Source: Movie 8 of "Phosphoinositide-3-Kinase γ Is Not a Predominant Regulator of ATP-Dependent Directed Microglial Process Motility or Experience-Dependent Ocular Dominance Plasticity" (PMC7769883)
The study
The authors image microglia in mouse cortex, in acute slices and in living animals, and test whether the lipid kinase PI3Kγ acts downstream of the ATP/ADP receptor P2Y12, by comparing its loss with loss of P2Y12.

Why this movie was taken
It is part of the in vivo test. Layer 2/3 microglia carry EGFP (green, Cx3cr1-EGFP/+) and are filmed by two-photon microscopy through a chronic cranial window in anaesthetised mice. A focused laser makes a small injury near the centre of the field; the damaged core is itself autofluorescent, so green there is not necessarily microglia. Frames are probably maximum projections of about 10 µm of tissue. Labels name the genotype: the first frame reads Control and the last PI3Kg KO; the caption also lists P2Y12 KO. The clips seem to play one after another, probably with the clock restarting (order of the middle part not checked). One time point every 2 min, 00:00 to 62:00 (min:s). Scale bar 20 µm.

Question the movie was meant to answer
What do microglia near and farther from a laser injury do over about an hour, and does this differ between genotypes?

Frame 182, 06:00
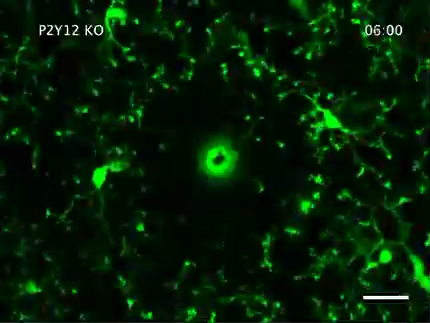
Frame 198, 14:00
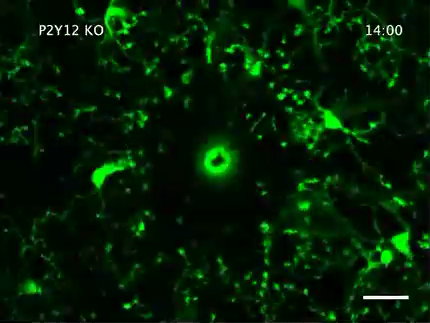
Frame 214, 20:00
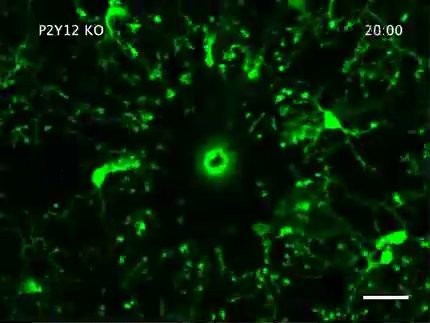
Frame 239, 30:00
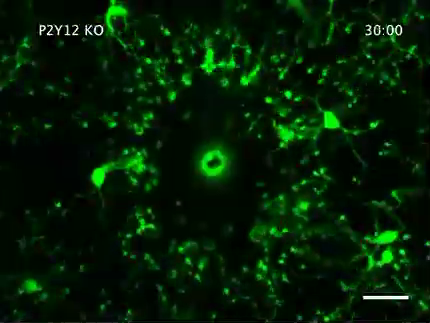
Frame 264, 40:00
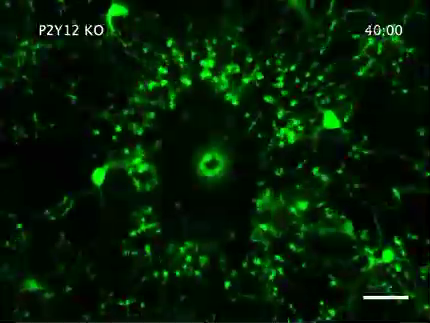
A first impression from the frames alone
One P2Y12-null cell body travels toward the wound in two runs, pausing beside a stationary soma. Seen: the body slides about 17 µm at 06:00–14:00, pauses next to a round soma that does not move, then runs again at 34:00–38:00 before dimming and disappearing. It comes nearly 40 µm closer to the wound. The neighbour's stillness rules out stage drift. Established: microglial somata rarely move this far within an hour, and Cx3cr1-EGFP also labels monocytes and border macrophages. Inference: this may be soma translocation along a leading process independent of P2Y12, or a different cell type, perhaps moving along a vessel.

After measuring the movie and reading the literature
One brain immune cell crawls toward a wound
In one mouse lacking the ATP/ADP sensor P2Y12, one of five fluorescent cell bodies followed crept and squeezed about 50 µm toward a tiny laser wound in about 40 minutes while the other four stayed put; what kind of cell it was, and whether the wound drew it, is untested.

The key tests for cause and cell type cannot be run on this movie, and the test of the proposed mechanism came out mostly negative. What is firm is the movement.

One of five cell bodies followed in the P2Y12 KO clip travels toward the wound; none of four in control or six in PI3Kg KO does. It enters elongated from the right edge, slides 16 µm at 06-14 min with a dumbbell shape at 12:00, creeps 7 µm past a stationary soma, nearly stops at 24-30 min, and runs again, fastest at 34-38 min. Net travel is 51 µm by 42 min, heading within 1 degree of the wound line; its largest 30-min displacement is 39 µm against at most 3.9 µm for the 14 other somata. Three corrections to the first reader: movement starts at 00:00, the pause is partly creep, and the body continues, dim, to 42 min. Run 2 begins across an acquisition gap, so only its onset time is soft.

It is not drift. Overlapping masks and falling signal favour one cell sinking out of the 10 µm slab, although a brightness step at 34-36 min leaves a small chance of two bodies.

Soma translocation along a leading process is not established. Leg 1 lay on earlier signal on one path definition, but not at 8-10 min on a shorter path; leg 2 did not, early or just before arrival. A branched start favours a microglia, but a perivascular macrophage or monocyte is a serious rival: vessels and cell identity are unmarked.

Nor is the wound shown to be the cause. Zero of 8 somata moved in P2Y12 KO baseline and 0 of 10 in P2Y12 KO slices, in shorter clips; 1 of 5 against 0 of 8 is what chance gives 38% of the time. One cell says nothing on what P2Y12 loss does.

The paper shows the displaced body without comment in Figure 6B; passages read concern processes. F008 is a cartoon; Extended Data 6-1 was available only as a legend. The nearest paper opened, PMC6019563, already reports cell bodies migrating to laser lesions, and PMC12157537 run-and-pause movement. What remains new is one early, fast case in a P2Y12-null field. It needs depth stacks, a vessel dye, a microglial marker and counts across mice.

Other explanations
(a) Perivascular or border macrophage, or monocyte, perhaps along a vessel: about 35%. FOR: fast, squeezing, skirts dark round profiles, reporter labels these cells, path not on a visible process. AGAINST: branched thick processes at the start; labelled monocyte-derived cells near laser microbleeds were seen only from days on (PMC6019563). (b) Cell already migrating, independent of the wound (cuts across cell type): about 40%. FOR: already elongated at 00:00, n=1, count test uninformative. AGAINST: net heading 1 degree from the wound line; 0 of 8 P2Y12 KO baseline somata moved >1.4 µm. Old age is an unlikely primer: mice were P21-P120. (c) Two bodies at different depths: about 8%. FOR: brightness step at 34-36 min. AGAINST: overlapping masks and continuous shape change. (d) Drift or splice: <2%; the 32-min acquisition gap makes only the onset of run 2 uncertain.

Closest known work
Nearest: PMC6019563 (opened). In vivo two-photon, Cx3cr1-GFP/+ mice, laser microhemorrhage: a process extends and thickens, then the cell body follows it toward the lesion, up to 40 µm, beginning within hours. Same: inward whole-cell migration to a laser lesion. Differs: not P2Y12-null, bigger bleeding lesion, slower, followed over 48 h. PMC13476746 (opened): migration to cortical laser lesions averages about 3.1 µm/h, distant cells starting at about 8-12 h, about 25% of cells, unaffected by Ccr2 loss; same target, P2Y12 present, imaged every 4-6 h so fast runs would be averaged out. PMC12157537 (opened; eLife version PMC12782555 seen in search only): EGFP+ cells in prion-infected slices run, pause at cell bodies and run again, 13-19 µm/h; it also quotes 25-36 µm/h for developing microglia. PMC13365027 (opened): mobile somata in aged slices. PMC8341987 (opened): repopulation without P2Y12, over days. PMC8421455 (opened): capillary-associated microglia crawling or hopping over days/weeks. Eyo et al. 2018 (reduced rearrangement in P2Y12 KO) was not openable; known through citations. Left as new: only the early, fast time course of one unidentified EGFP+ cell in a P2Y12-null field.

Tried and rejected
Drift/registration: rejected. Body swap: not supported, not excluded without depth. Migration along a pre-existing process: suggestive for leg 1 on one path definition, lost on a shorter path at 8-10 min, negative for leg 2 at 2-10 min and at 14-34 min; the random-placement null is crude and a misplaced path of a few pixels would weaken it. Second example in control: an elongated body at the top brightens from about 22-26 min, its front advances about 11 µm while its rear stays, so extension or entry into plane. Automatic soma linking produced three false movers in the process halo, replaced by hand-seeded tracking. Undersampling of movie 2 P2Y12 KO corrected.

